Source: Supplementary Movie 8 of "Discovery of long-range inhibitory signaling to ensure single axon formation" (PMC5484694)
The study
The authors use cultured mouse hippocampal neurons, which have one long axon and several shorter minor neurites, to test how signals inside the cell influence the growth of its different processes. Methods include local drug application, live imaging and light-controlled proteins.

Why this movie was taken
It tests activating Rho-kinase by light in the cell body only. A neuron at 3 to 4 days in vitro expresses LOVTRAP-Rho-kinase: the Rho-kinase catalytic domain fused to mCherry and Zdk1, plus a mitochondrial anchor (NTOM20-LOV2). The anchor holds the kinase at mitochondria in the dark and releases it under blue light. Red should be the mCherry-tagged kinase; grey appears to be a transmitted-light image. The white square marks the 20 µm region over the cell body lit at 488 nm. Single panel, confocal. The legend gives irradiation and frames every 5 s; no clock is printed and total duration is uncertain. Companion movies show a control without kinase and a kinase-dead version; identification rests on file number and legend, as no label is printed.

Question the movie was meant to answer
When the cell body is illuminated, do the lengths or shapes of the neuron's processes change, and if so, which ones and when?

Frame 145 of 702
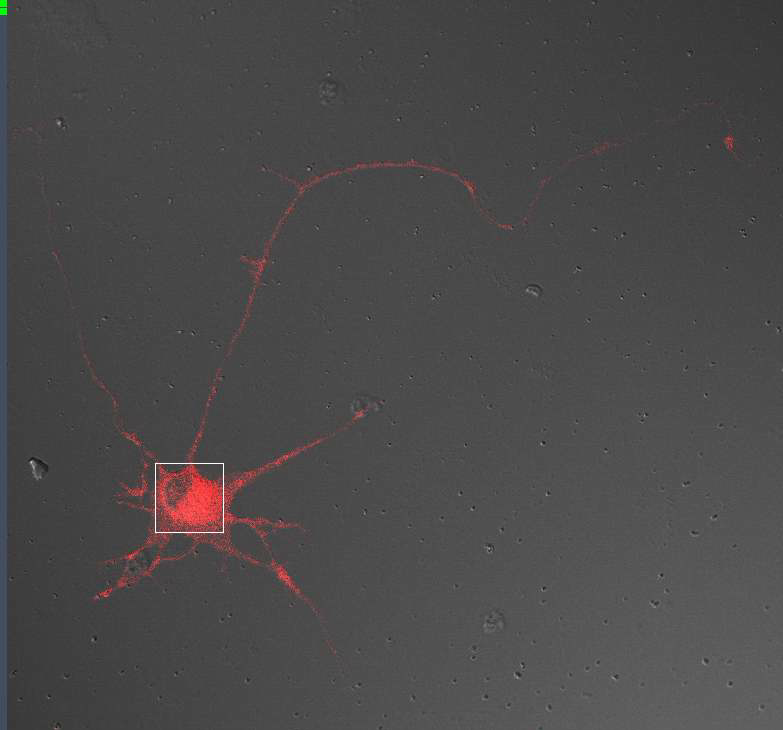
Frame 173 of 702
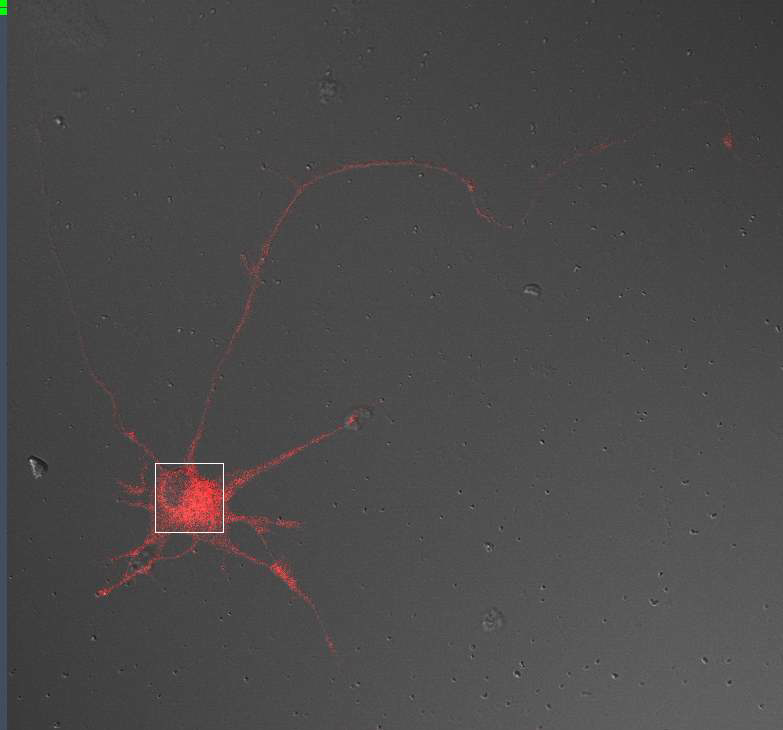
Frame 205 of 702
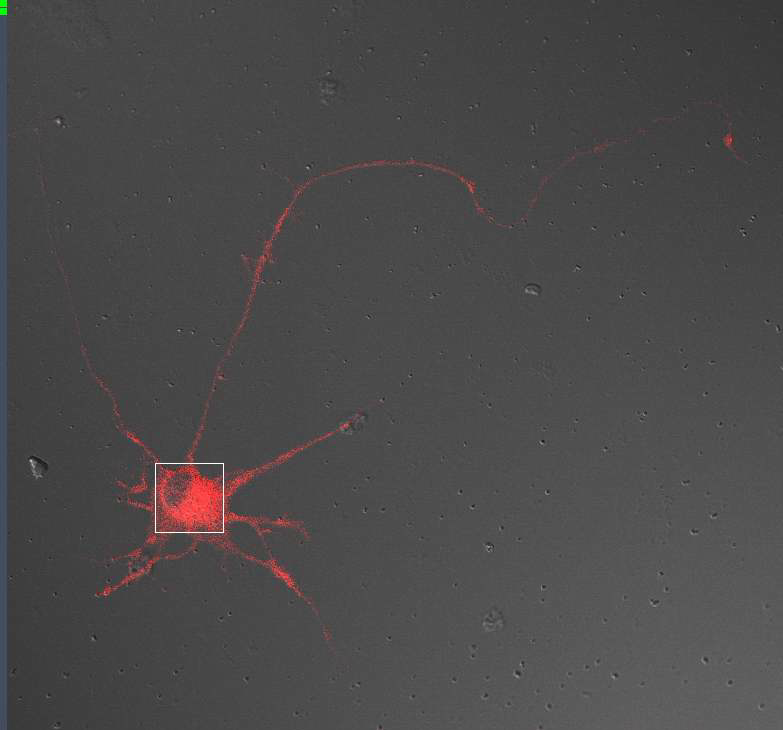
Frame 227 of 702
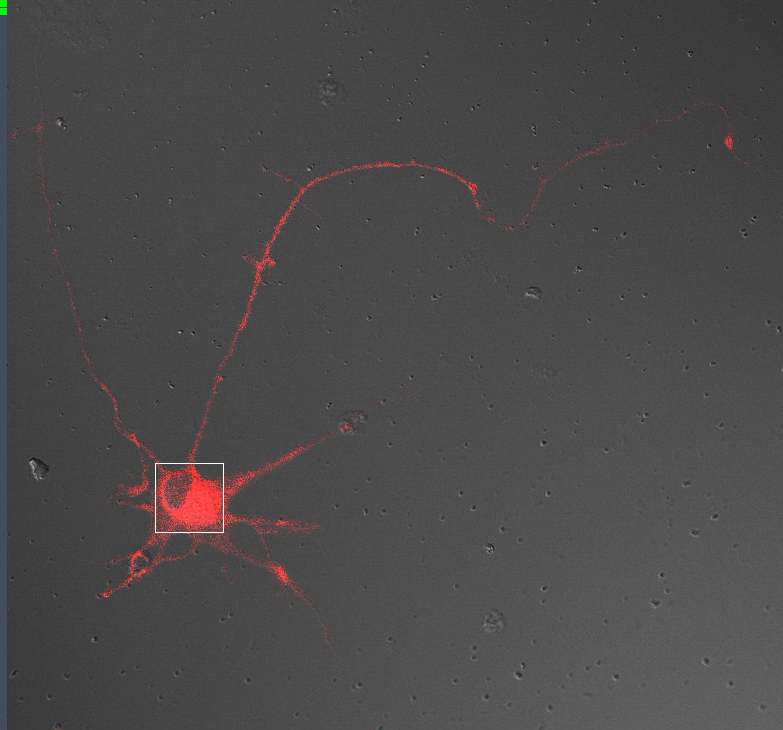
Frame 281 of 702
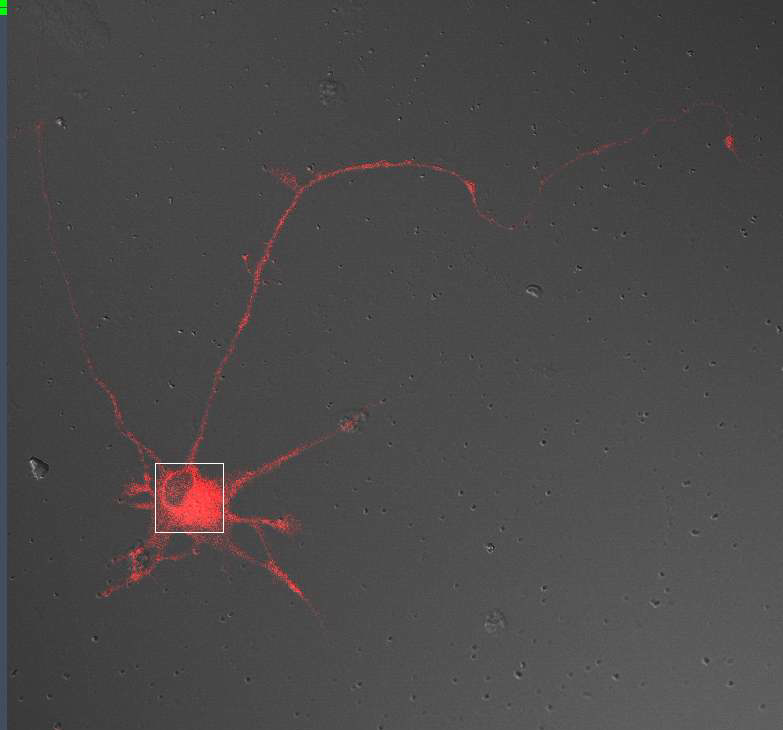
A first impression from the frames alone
Debris and a kinase-rich bead travel inward in bouts along a neurite that keeps its distal thread. Frames: the clump is still before and just after the mark. It starts toward the soma about 7 min after the mark appears (at 5 s per frame) and covers roughly 13–16 µm in bouts. There are pauses, and one small reversal around frames 401–425, while a thread persists beyond. Established: particles on actin-rich protrusions can ride rearward actin flow that depends on myosin II. Inference: released Rho-kinase could raise myosin-driven rearward flow or cortical tension without shortening the neurite, so length measurements would miss it. The latency suits the light, but the movement continues after the mark vanishes and this is one clump.

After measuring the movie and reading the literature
Neurite clump hauled inward while its thread stays
In one neuron, after light released Rho-kinase in the cell body, a clump on one short neurite was carried about 14 µm toward the cell body in three bouts while a very thin thread beyond it stayed in place; it looks like ordinary retraction that leaves a fibre behind, but no control movie has such a clump, so the cause is untested.

No companion movie has debris on a minor neurite (0 of 4 opened), and there is no myosin block or membrane label. Whether active Rho-kinase causes this movement is therefore untested. What follows concerns one clump on one neurite of one cell.

The movement itself is real. A grainy clump sits about 45 µm from the soma edge through the short baseline and the first seven minutes or so of light, then moves to 31.6 µm by the end of the light and 30.8 µm by the end of the movie. It goes in three bouts with outward drifts of 1-2 µm between. Fixed specks beyond it stay still in the same kymograph. The clock is uncertain: 5 s per frame by the legend, nearer 6 s if activation lasted 60 minutes.

A thread does persist. Averaged images show a fine filament past a fixed speck, clear to about 65 µm through the last minutes of light; its outermost part is unresolved by the end. The bright bead lies in the clump and dims after frame 380.

The simplest reading is that the thick part of the neurite retracts with its load and leaves an attached fibre. Such remnants are published for ROCK-myosin II retraction, and the paper reports shortening with this construct. The edge of strong red follows the clump, and the shaft dims, but the clump is itself red, so this is weak evidence. Against it, movement continues after the light, and the faint red edge at times lies well beyond the clump. Surface flow over a stable neurite is not excluded.

A wave may contribute to one of three bouts: an outgoing red packet meets the clump at about frames 365-375 and inward motion stops. Growth cones meeting and merging with actin waves are known. The other strong packet ran inward, and the control neuron also shows an outgoing one, so packets do not need active kinase.

A second clump also ended most of the light period nearer the soma, but it was drifting inward before the light, is noisy, and is back out afterwards. It is not a replicate.

The paper shows the displaced clump in Fig. 3f without comment; its after-arrowhead sits near the speck beyond which the movie still shows filament. Supplementary Fig. 4 and Fig. 4 do not address this. That is a caveat for one neurite, not for the averages. A referee had found retraction hard to judge. The deciding experiment is bead and actin-speckle tracking with a membrane label in active and kinase-dead cells.

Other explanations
1. Spontaneous wave drawing the distal neurite inward (about 0.25 as main cause; plausible for bout 2). Count: 1 of 3 bouts has a clear outgoing red packet. A scan of the shaft at 22-33 µm gives one outgoing packet above the 99th percentile (frames 337-375, 3.5 µm/min at 5 s/frame, excess 0.76, 99th percentile 0.35); a ridge fit over 335-371 gave 5.1 µm/min. Packet and clump meet and the inward motion stops. The only other packet above that level runs inward (201-231, excess 0.60), at the end of bout 1. Bout 3 is mostly outside the scan because the clump enters that region. Known: growth cones retract 15-20 µm to meet an actin wave (2.2±0.4 µm/min) and merge; blebbistatin abolishes this. An outgoing packet also appears in the control neuron, about frames 190-230, so active kinase is not needed. Against: 2 of 3 bouts lack one; published pulls are transient; red is kinase, not actin.
2. Faster rearward surface or actin flow carrying debris over a neurite that is not retracting (first reader's view; about 0.15-0.2). For: filament persists, clump deforms. Against: no speckle or membrane marker; strong red edge moves with the clump; packets move both ways.
3. Detachment of a debris-laden tip unrelated to light (about 0.07). Not excluded.
4. Drift, focus or compression (below 0.03). Specks 7-15 µm away stay fixed. Compression does limit the red thread, whose edge falls on block boundaries.

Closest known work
Nearest: PMC4179426 (opened, passages): CB1R-ROCK-myosin II retraction of hippocampal growth cones leaving a thin membranous trailing remnant not counted in length. Same: retained remnant. Differs: drug, axons at 8 DIV, no ridden clump.
PMC5741660 (opened, passages): actin waves pull the growth cone back 15-20 µm, myosin II-dependent. Same: outgoing packet meets an incoming distal structure. Differs: 1-2 DIV, no Rho-kinase release, transient.
PMC13538037 (opened, passages): soma-initiated actin waves trigger myosin II-dependent neurite retraction; receiving neurite then extends. Differs: cortical neurons, no Rho-kinase tool.
PMC5484694 (source, opened): same cell, length loss; clump shift visible in Fig. 3f, not described.
PMC2518865 and PMC5299216 (abstracts only): rearward particle or bead transport on HeLa protrusions and fibroblast lamellipodia.
Left as new: one example with timing, bouts and a retained filament during somatic Rho-kinase release, and a caveat on where this neurite's tip is placed.

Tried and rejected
Drift or focus: rejected by fixed specks. Steady light-locked movement: rejected, it comes in bouts and continues after light-off. Every bout driven by an outgoing packet: not supported, 1 of 3. Second clump as a clean replicate: not supported. Red-edge tracking as proof of shaft retraction: partly circular, because the clump itself is red; the 50% edge jumps to about 23 µm in frames 543-651 and the 20% edge to 49.6 µm in 483-541. Kinase-dead kymograph is too noisy in the shaft to exclude packets. A numeric speck control in a check returned no value and is not used.

